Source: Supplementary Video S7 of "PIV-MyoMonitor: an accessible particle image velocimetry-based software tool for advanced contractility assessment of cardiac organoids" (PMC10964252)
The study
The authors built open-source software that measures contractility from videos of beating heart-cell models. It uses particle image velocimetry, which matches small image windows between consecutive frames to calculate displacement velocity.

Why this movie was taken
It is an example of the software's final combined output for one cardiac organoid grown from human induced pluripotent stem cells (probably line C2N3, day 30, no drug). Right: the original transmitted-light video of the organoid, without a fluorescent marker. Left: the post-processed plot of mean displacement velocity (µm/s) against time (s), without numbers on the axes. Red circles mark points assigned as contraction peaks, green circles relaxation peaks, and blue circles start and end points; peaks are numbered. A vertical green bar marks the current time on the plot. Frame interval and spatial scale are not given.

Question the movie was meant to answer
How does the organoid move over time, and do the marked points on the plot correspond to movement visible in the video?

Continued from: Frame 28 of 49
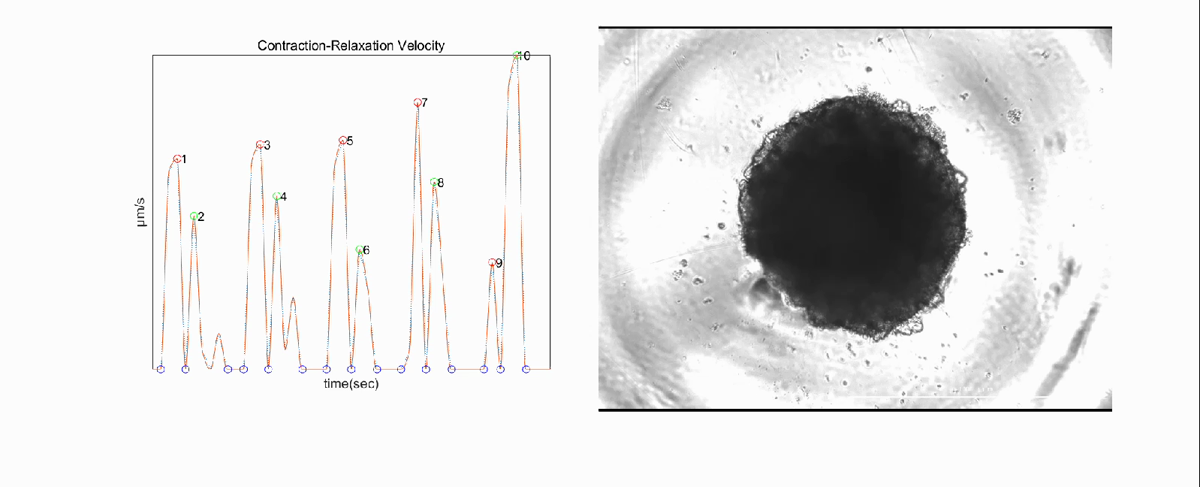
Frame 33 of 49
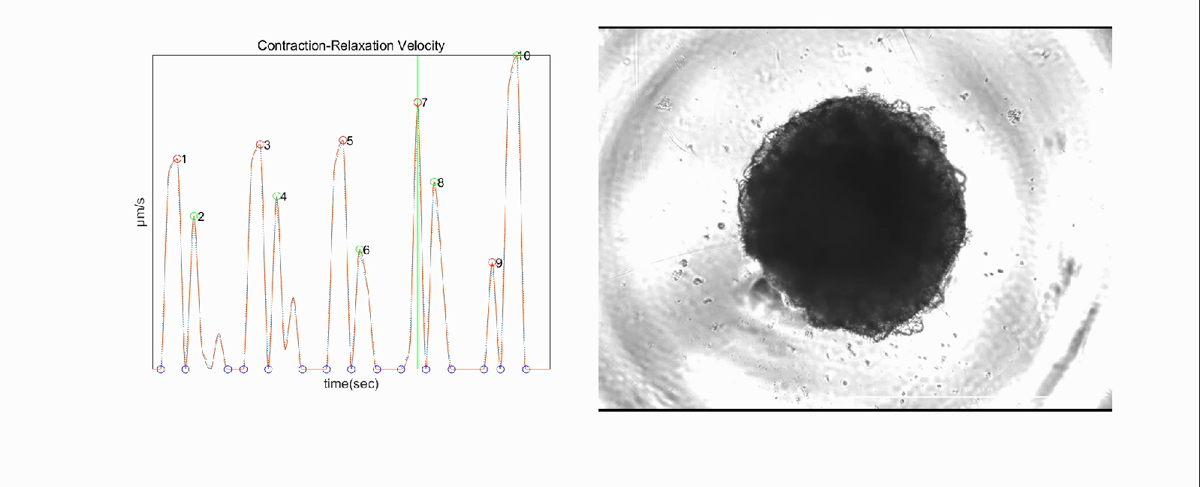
The organoid is just beginning its fourth contraction after a still rest. Its loose upper cells, the prominent blister and the lower edge keep their relaxed shape through the marked onset; in the last interval the blister flank shifts very slightly inward and the opposite flank outward, the same direction as the first step of earlier beats but only about a fifth of its size. The time bar is already at contraction peak 7. At peaks 1, 3 and 5 the first pull was much further advanced, so this mark comes before most of the movement it describes.

The one-frame offset explains this: the small foot of the curve one frame ago fits the slight shift, and peak 7 should describe movement from now to the next frame. Contraction that was spread over two intervals may then fall mostly into one, which alone could make peak 7 taller without stronger force from myosin.

This first movement comes nine frames after the last onset, matching the nine-frame spacing between peaks 5 and 7. Cardiomyocytes have therefore probably already fired, and calcium is only starting to switch on the thin filaments.

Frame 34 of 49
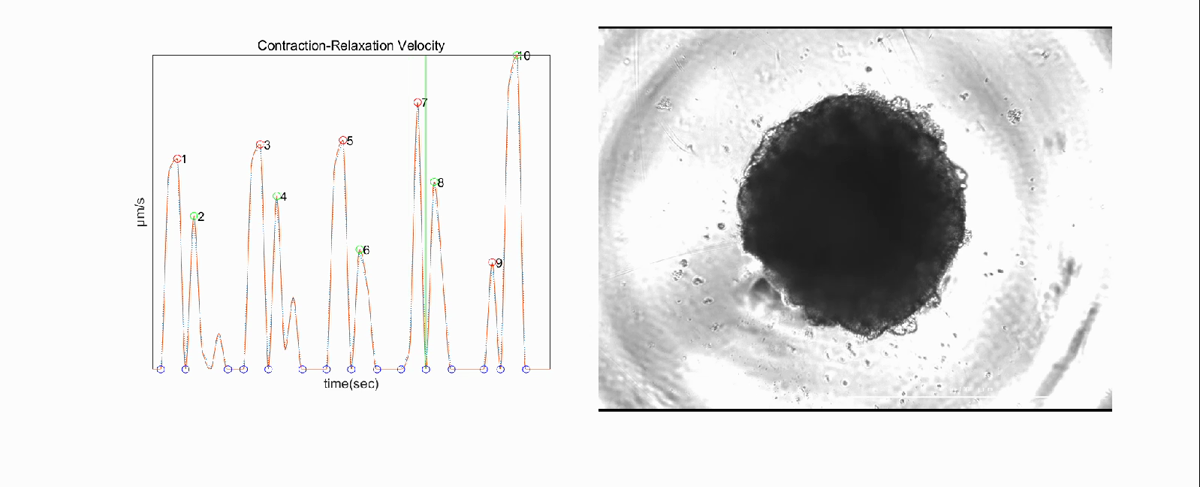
The organoid now contracts strongly in its fourth beat, and nearly all of the movement falls within this one interval. The top, the blister flank and the opposite flank move outward, while the loose cells along the lower edge are pulled toward the core. The small rounded protrusion beside the prominent blister already stands clear. In earlier beats that protrusion appeared only in the second step.

The sideways and upward shifts, seen one after the other before, are now caught together. The two steps are therefore probably parts of one quick twitch along a curved path, previously caught midway by the camera. Peak 7 marks real contraction, shown one frame late, and its height need not mean stronger myosin force.

The faint first shift one interval earlier puts this onset nine frames after the last, following two spacings of ten, so the pacemaker's period is probably between nine and ten frames. The organoid should recoil after relaxation peak 8.

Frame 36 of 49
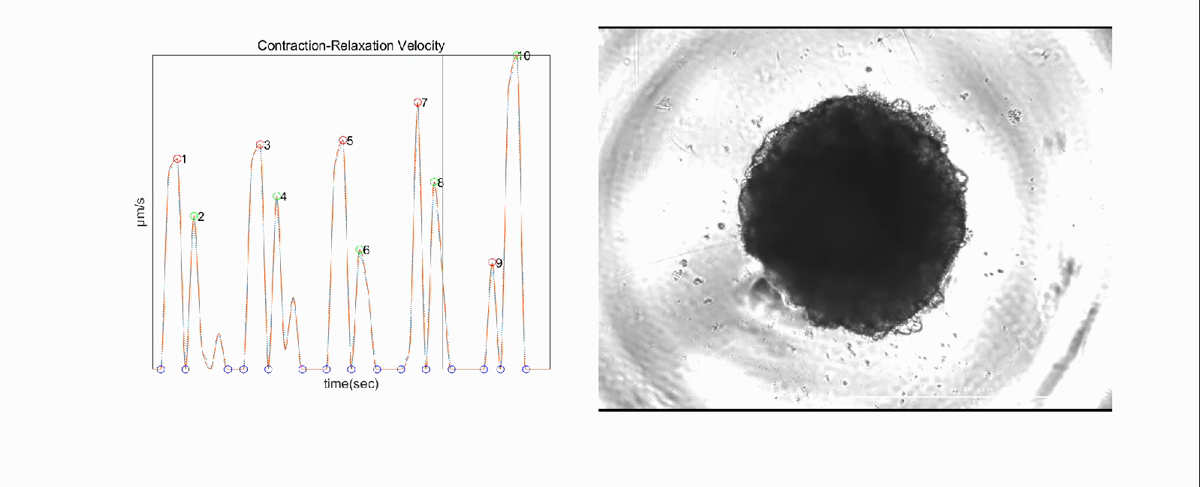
The organoid recoils from its fourth contraction. After a frame that repeats the previous image while the time bar reaches relaxation peak 8, the opposite and upper flanks move back inward, the lower edge moves outward, and the small rounded protrusion settles against the prominent blister. About two-thirds of the displacement is undone in this interval. Peak 8 thus matches real relaxation, seen one frame late, as peaks 2, 4 and 6 did.

The recoil comes three frames after the first slight movement, as in earlier beats, which supports an ordinary twitch sampled at a different moment rather than a stronger one. The sideways shift is fully reversed now, while part of the upward shift remains. Calcium is probably falling, so cross-bridges detach faster than they form and strained matrix and cell contacts pull the rim back.

The plot is still well above zero here, which with the offset implies some further recoil. More displacement is left than at this stage of earlier beats, so the next frame is a useful test.

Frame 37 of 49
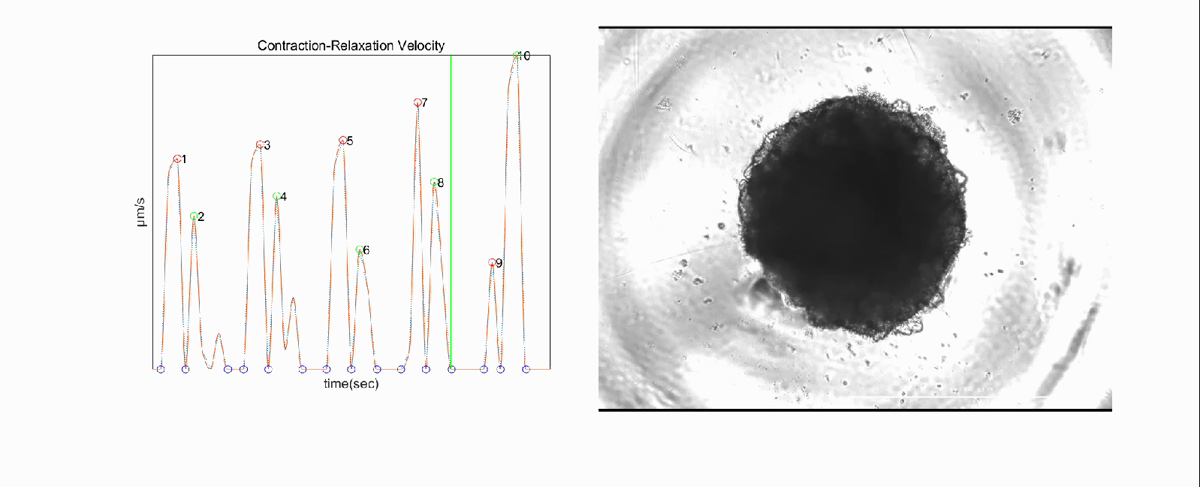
The organoid is completing its fourth relaxation with a clear last stretch of recoil. The upper rim and the blister flank move inward and the lower edge moves outward, taking the tissue from about a third of its displacement to about a tenth.

This is the test I proposed, and it favours the plot: with the one-frame offset, the speed still above zero at the previous frame fits this settling. The movement is more than twice that seen at this stage of beat three, because the camera caught the main recoil earlier and left more of it for the next frame. The whole image, including the empty medium, is also refreshed here, so part of the plotted speed and the change in translucency probably do not come from the tissue.

The time bar now reaches the mark closing the beat, which predicts stillness next. In most cardiomyocytes, calcium is probably approaching its resting level; the last cross-bridges detach and elastic matrix restores the resting shape. Pacing cells may already be drifting toward beat five, where peaks 9 and 10 still need checking.

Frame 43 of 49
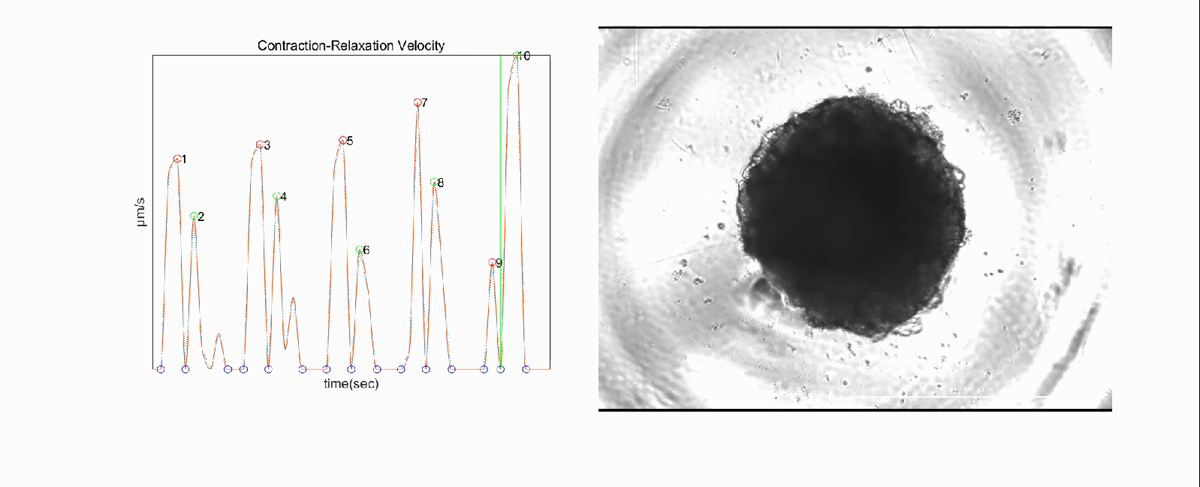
The organoid starts its fifth beat after a still rest. Its rim cells and blisters keep the relaxed shape until the last interval, confirming the predicted stillness. Then the flank with the prominent blister is pulled inward, the opposite flank moves outward and the lower fringe flattens and smears along the core, as in the first step of earlier beats. Peak 9 therefore marks real contraction, again one frame late.

This visible onset comes ten frames after the faint start of beat four, which supports a pacemaker period between nine and ten frames. Calcium has probably just risen, letting myosin pull. The shift is about three-quarters of that in beats one to three and still purely sideways, so the camera probably caught only the start of the twitch, which could explain the low peak 9 without weaker force.

This matters for peak 10, whose label remains open: its shoulder followed by a peak resembles contraction peaks 1, 3 and 5. If the relaxation label is right, the tissue should recoil next; a bulge of the blister flank during peak 10 would show that it also contains contraction.

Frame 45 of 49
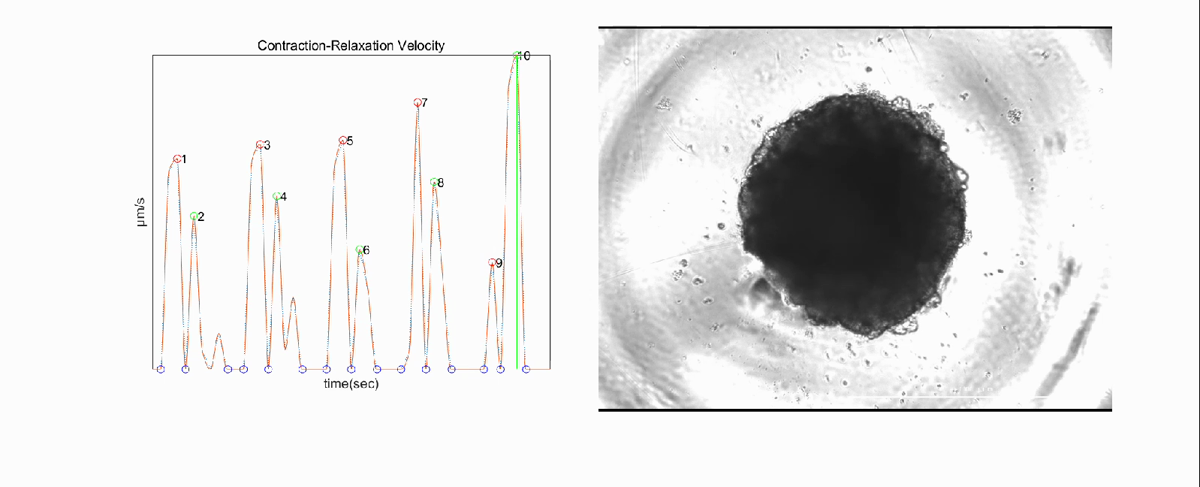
The organoid is still contracting in its fifth beat. One frame adds nothing, because it repeats the previous image; then the flank with the prominent blister and the top move outward, the small rounded protrusion stands clear, the opposite flank shifts inward and the lower edge is pulled toward the core. This was the late contraction step in beats one to three, whereas in relaxation the protrusion sank back and the lower edge moved outward.

The gap in the curve after peak 9 is therefore not a pause in the tissue. Its zero comes from the repeated frame, which splits one twitch: peak 9 holds only its sideways start, and the rise to peak 10 describes the rest of the contraction. The relaxation label does not fit this part of the peak. Myosin is probably still building force at the usual pace.

The time bar has now reached the top of peak 10. With the one-frame offset, that top describes the next interval: a return to resting shape would support the relaxation label there, while further bulging would make the whole peak a contraction.

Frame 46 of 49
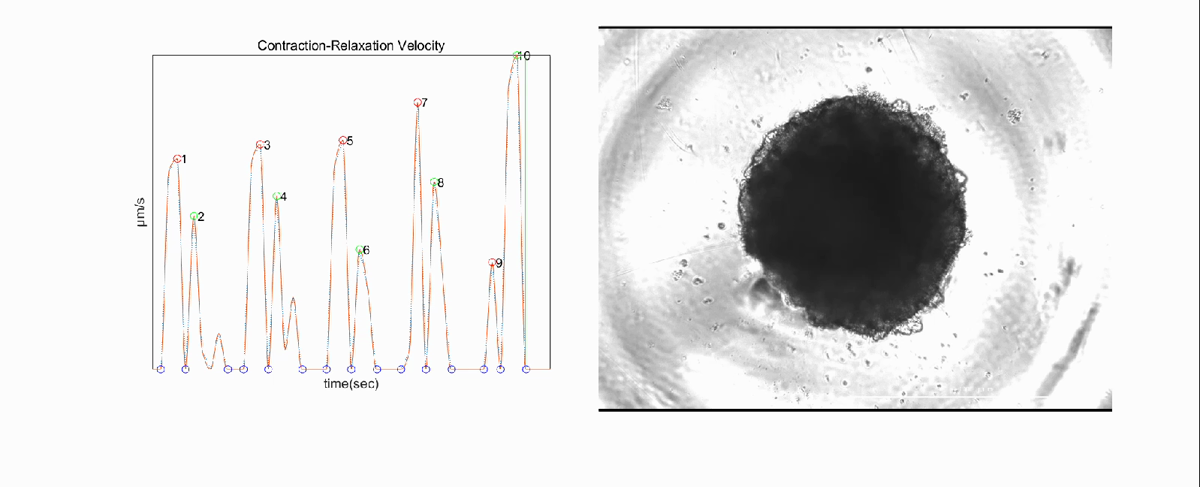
The organoid now recoils from its fifth contraction. The small rounded protrusion sinks back into the margin, the blister flank and upper rim move inward, and the lower edge moves outward, as in beats one to three. About four-fifths of the displacement is undone in this interval. With the one-frame offset, the top of peak 10 describes this interval, so its relaxation label holds there.

The lobe as a whole is mixed: its shoulder covers the late contraction one interval earlier, so the tall, broad peak fuses contraction with recoil. Its height is also suspect, because the whole image, including the empty medium, is refreshed in this same interval, and the velocity map shows strong scattered points in the core, where the earlier refreshes also put them. Neither width nor height is a pure measure of relaxation.

The recoil comes three frames after the first visible movement, as in the other four beats, so the twitch kept its usual timing. No frame without movement separates contraction from recoil here, which further weakens any idea of a hold near full shortening. Calcium is probably falling normally, with cross-bridges detaching and strained matrix pulling the rim back. The end mark predicts stillness next.

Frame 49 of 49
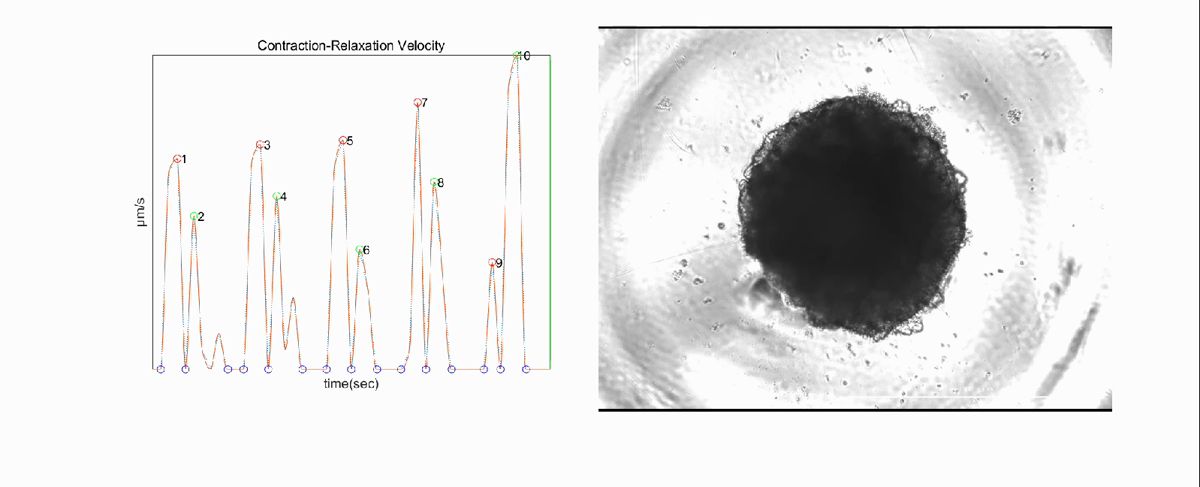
The organoid is back in diastole and stays there to the end of the movie. Its upper fringe, prominent blister and lower edge make one last slight settling movement and then keep the relaxed shape, confirming the end mark after peak 10 to within that small remainder. The fifth recoil was therefore mostly over within about one frame interval, despite its tall peak.

Calcium is probably low and few cross-bridges are attached, so elastic matrix and cell contacts set the shape while pacing cells drift toward threshold. Five onsets nine to ten frames apart would put the next beat three or four frames after the movie ends.

Overall, every numbered peak includes real movement, shown about one frame late, so the marks report rhythm well. Peak heights and the boundaries between contraction and relaxation are less reliable: each twitch has only a few samples, repeated frames give false zeros, and image refreshes add false speed. Differences in height need not reflect changes in myosin force or calcium removal.

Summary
The organoid beats five times without visible outside pacing, presumably driven by its own pacemaker-like cells. Visible movement begins at frames 4, 14, 24, 33 (faintly) and 43, and recoil appears at frames 7, 17, 27, 36 and 46, three frames after each onset. Slight settling follows each recoil, and the tissue is otherwise still between beats. The frame interval is not given here, but another recording of the same organoid is labelled 11 frames per second (and day 28). At that rate a beat takes about 0.9 s, or roughly 67 per minute.

In each beat the rim moves along a small loop. It first shifts away from the prominent blister, then the blister flank and top swing outward while the lower edge is pulled in, and finally it returns without the sideways step. Much of this is a shared rocking of the ball, about two percent of its radius, with a smaller change of shape. From other work, each beat would start with an action potential spreading through gap junctions and raising calcium, so that myosin pulls on actin. Calcium removal would then let strained matrix and cell contacts restore the resting shape. None of these molecular steps is visible here.

Contraction looks stepwise in most beats but nearly single-step in beat four, probably because few frames sample each quick twitch.

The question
The movie answers this partly. The organoid moves in brief, repeated twitches separated by rest, and all ten numbered peaks include visible movement: contraction at frames 4–5, 14–15, 24–25, 33–34 and 43, relaxation at 7, 17, 27, 36–37 and 46. Movement appears one frame after its plotted speed, most clearly at peak 7, where the tissue has barely moved at frame 33 and is contracted at 34.

Two recording effects distort the curve. Repeated frames give false zeros: in beats one to four they fall between contraction and recoil and mark a useful boundary by chance, but in beat five one falls inside the contraction. Peak 9 is therefore only the start of that contraction, and peak 10 fuses its end (frame 45) with recoil (frame 46). Whole-image refreshes every nine frames add false speed in the core: they probably explain the unnumbered bumps after peaks 2 and 4, broaden peak 6, add to the tail of peak 8 and inflate peak 10. Without axis numbers, and with an opaque core, speed and force cannot be judged.

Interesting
1. The organoid moves unevenly, along much the same path in every beat. Cardiomyocytes may be concentrated on one side, so that their pull rocks the ball and displaces softer, non-muscle rim cells. I am fairly sure of the pattern but not of the cause, since tilt could mimic it. Imaging in two planes, then staining the same organoid for cardiac troponin T, would test this.

2. The rim returns by a different route from the one it took out. Some regions may build or release force later than others, though viscous drag or a loose attachment could also bend the path. I am fairly sure of the loop, but each beat has only three or four distinct moving images. The apparent hold near full shortening is not good evidence of a plateau, because those frames are repeats. Video at 100 frames per second or more with a calcium indicator would show the true path and whether any plateau exists.

3. Onsets are nine to ten frames apart, suggesting one dominant pacemaker region. I am confident of the regularity over five beats, but the single source is a guess. Optical voltage mapping could locate it, and ivabradine could test whether HCN current sets its rate.

